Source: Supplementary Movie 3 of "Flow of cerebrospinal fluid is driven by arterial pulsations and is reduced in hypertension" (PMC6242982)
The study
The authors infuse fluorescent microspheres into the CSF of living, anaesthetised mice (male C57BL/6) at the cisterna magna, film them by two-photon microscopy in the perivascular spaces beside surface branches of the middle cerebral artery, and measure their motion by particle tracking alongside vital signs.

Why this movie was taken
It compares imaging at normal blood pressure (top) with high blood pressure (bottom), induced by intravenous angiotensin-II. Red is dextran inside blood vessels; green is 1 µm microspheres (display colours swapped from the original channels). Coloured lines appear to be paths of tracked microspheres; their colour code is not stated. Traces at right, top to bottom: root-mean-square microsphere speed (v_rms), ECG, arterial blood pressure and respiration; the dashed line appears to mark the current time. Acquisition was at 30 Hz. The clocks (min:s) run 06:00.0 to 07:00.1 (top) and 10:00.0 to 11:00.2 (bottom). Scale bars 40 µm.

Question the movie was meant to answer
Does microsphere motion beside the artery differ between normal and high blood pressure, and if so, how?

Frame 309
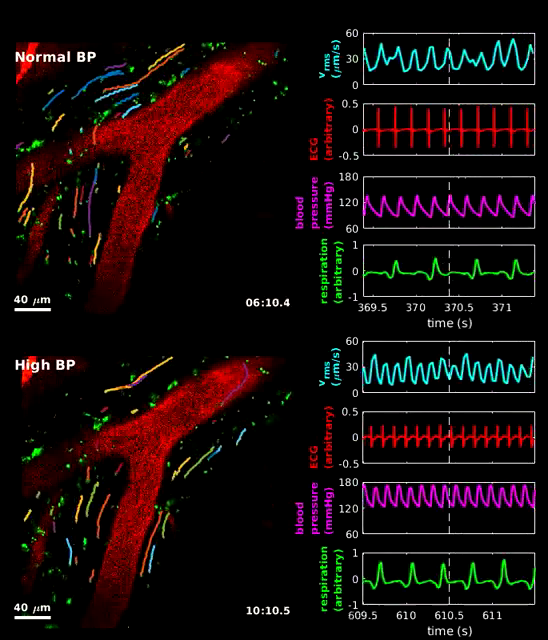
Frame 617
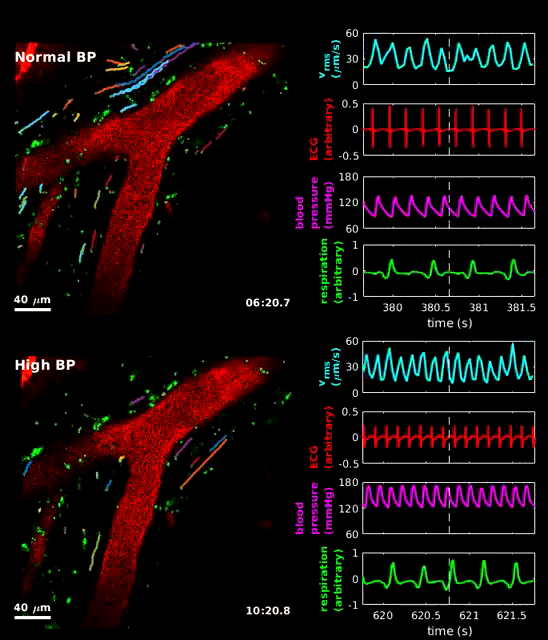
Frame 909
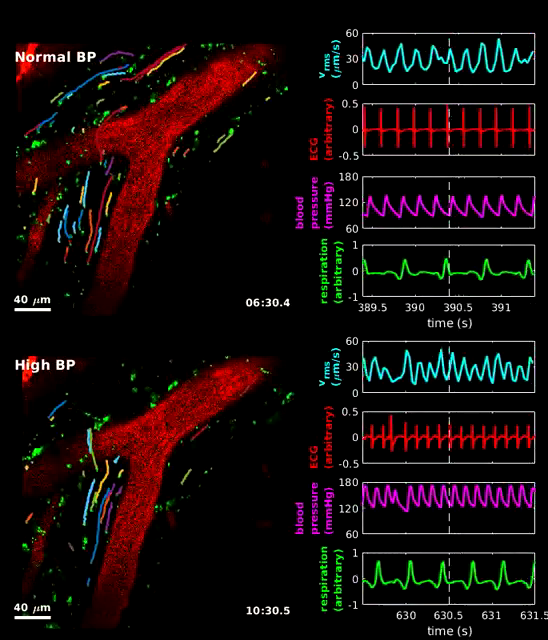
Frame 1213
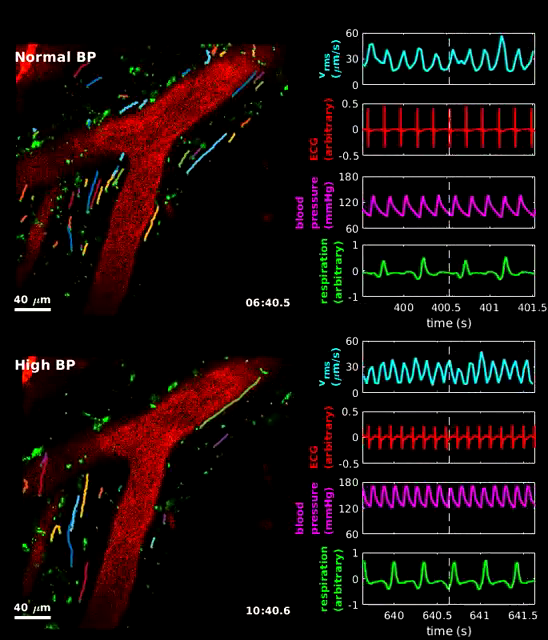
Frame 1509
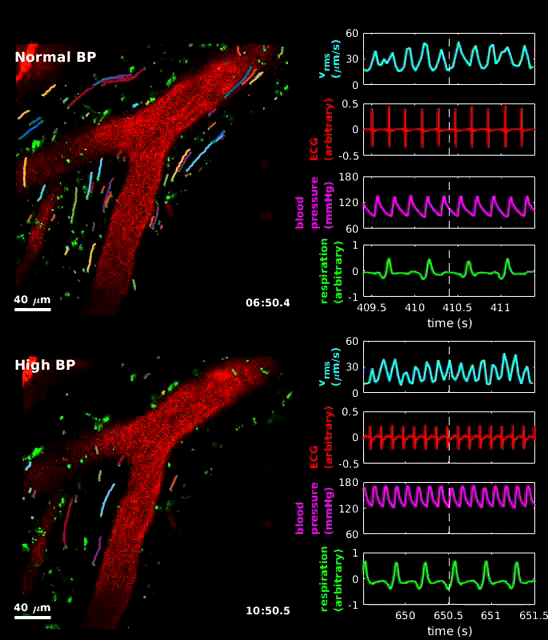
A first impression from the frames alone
Two missing pulses abolish the surge but leave residual perivascular motion. Two early, tall ECG complexes barely raise arterial pressure. The CSF beside the artery skips its surge, yet v_rms stays at about 9-20 µm/s instead of falling to zero. This is an unplanned test of the drive: electrical firing and breathing continue, and only the delivered pressure pulse is lost. The residue could be steady onward flow not powered by the local pulse, decaying inertia, breathing or tracking noise. Onward flow during a pause would imply a driver besides the beat-by-beat wall pump.

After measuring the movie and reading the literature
Skipped pressure pulses remove fluid surge beside artery
In one mouse with raised blood pressure, two early heartbeats failed to deliver a full pressure pulse and the fluid beside the brain artery skipped its surge both times; in the only one of the two pauses that the film could resolve, tracked beads moved forward much less than usual, so the leftover plotted speed is not clear evidence of a second pump.

What could not be tested comes first: only every fourth frame was available, so truly signed velocity in both pauses was out of reach, artery wall motion was not measured, and there are two events in one mouse.

Two early, tall ECG complexes occur in the high-pressure minute, at 626.94 and 629.82 s, and cause its only two abnormally low pressure feet among 470. Their form suggests premature ventricular beats. Each ejects poorly: pressure makes a small bump, then runs down to 115 mmHg. The fluid beside the artery follows the pressure and not the ECG: v_rms skips a surge in 2 of 2. The first reader saw this correctly, and it is a fair test of the drive.

The residue is weaker evidence. v_rms is a root mean square without sign and cannot reach zero. The pause values, 8-20 um/s, match the troughs before ordinary beats (median 13) and the long diastoles of Movie 2 (15-17). Brownian motion at 30 Hz should add about 9 um/s (calculated), and stuck clusters jitter by a similar amount. The reader's refutation test is thus only partly met: the floor reaches the low end of the range, and some real motion probably remains.

The coloured tracks end at each bead, and the kept frames are about one heartbeat apart. In the one interval lying wholly within a pause, tips advanced 0.37 px (about 3 um/s, n=10) against 1.50 px around it, and 0.37 v 1.14 px against local baselines (P=0.004). Against this, three of 244 other intervals were as low, and pause 1 showed no distinct drop (25th of 169). Bead centroids, an unreliable check, did not settle it.

Inertia is excluded by a Reynolds number near 0.001. Breathing is a poor candidate, since both pauses fall between breaths. A steady component of a few um/s, or a larger one cancelled by backflow, remains possible; Movie 2's diastolic tip growth would favour it if jitter did not inflate it. Fig 5c shows velocity turning negative late in the high-pressure cycle, and the authors argue from such reversal that any steady gradient is weaker than pumping.

The surges after the pauses are large (49 and 45 um/s, 4th and 11th of 468). The second brought only 0.48 px of tip advance (n=6), a lead at most.

I found no single-ectopic analysis in the source text or in seven searches. The events fit the paper's conclusion and do not show another driver. The authors' signed 30 Hz velocities over all ectopics would settle it.

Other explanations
1. Steady onward flow from a driver other than the local pulse. For: v_rms exceeds the estimated floor; Movie 2 diastolic tip growth is 6-8 um/s (medians 2-4), though jitter inflates that measure; a static gradient can carry net flow in models (PMC7771676). Against: advance in pause 2 is a quarter to a third of baseline; Fig 5c shows reversal. A component of a few um/s, or a larger one offset by diastolic backflow, is not excluded. About 20% that it contributes importantly.
2. Decaying inertia. Against: Re about 0.001, quasi-static flow; v_rms falls to 8.3 um/s within about 80 ms of its peak. Under 2%.
3. Breathing. Against: both pauses lie in the flat stretch between breaths, 0.11-0.17 s after a breath peak; mean trough v_rms varies only 14.0-17.3 with breathing phase. About 5%.
4. The weak ectopic pulse still moves a little fluid. For: pressure bump, and a v_rms shoulder of about 15.7 at 627.03 s after the 8.3 minimum. Likely minor contributor.
5. Tracking fluctuation mimicking a lost surge. v_rms peaks are also widely spaced at 615.2, 658.0 (high BP) and 375.2 s (normal BP) with normal pressure, but there v_rms stays raised or shallow instead of sitting in a long trough. Unlikely for both ectopics.
6. Chance low tip advance in pause 2: 3 of 244 other intervals were as low or lower, so chance is not absurd for a single interval.

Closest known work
Nearest: PMC6242982 (source, opened): beat-locked v_rms and late-cycle backflow. Same: surge follows the pulse, reversal late in the cycle. New here: single missing pulses, 2 events in one mouse. PMC7771676 (passages opened): models; wall pulsation gives oscillation with little net flow, a static gradient of 1.46 mmHg/m gives 20-30 um/s; same question, no skipped beats in the passages read. PMC7979157 (passages opened): flow is not driven by injection, driver called elusive; no missing-beat test in the passages read. PMC6833335 (passages opened): review; inertia negligible, flow quasi-static. PMC13348055 (not opened, abstract opening only): human atrial fibrillation, CSF flow by MRI before and after rhythm control; not perivascular beads. Seven searches returned no single-ectopic-beat test of perivascular flow.

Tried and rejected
Bead-centroid tracking at track tips for truly signed motion: poor agreement with track growth (r=0.2; 412 of 1391 usable), so not used; its values went both ways. Pause 1 as an independent test: kept frames straddle it and it is not distinct. First time-axis fit had a sign error and was redone. Tip advance v mean v_rms: weak, r=0.29. Movie 2 tip growth as a clean diastolic flow measure: rejected because jagged paths inflate it; taken at face value it would favour residual forward flow.

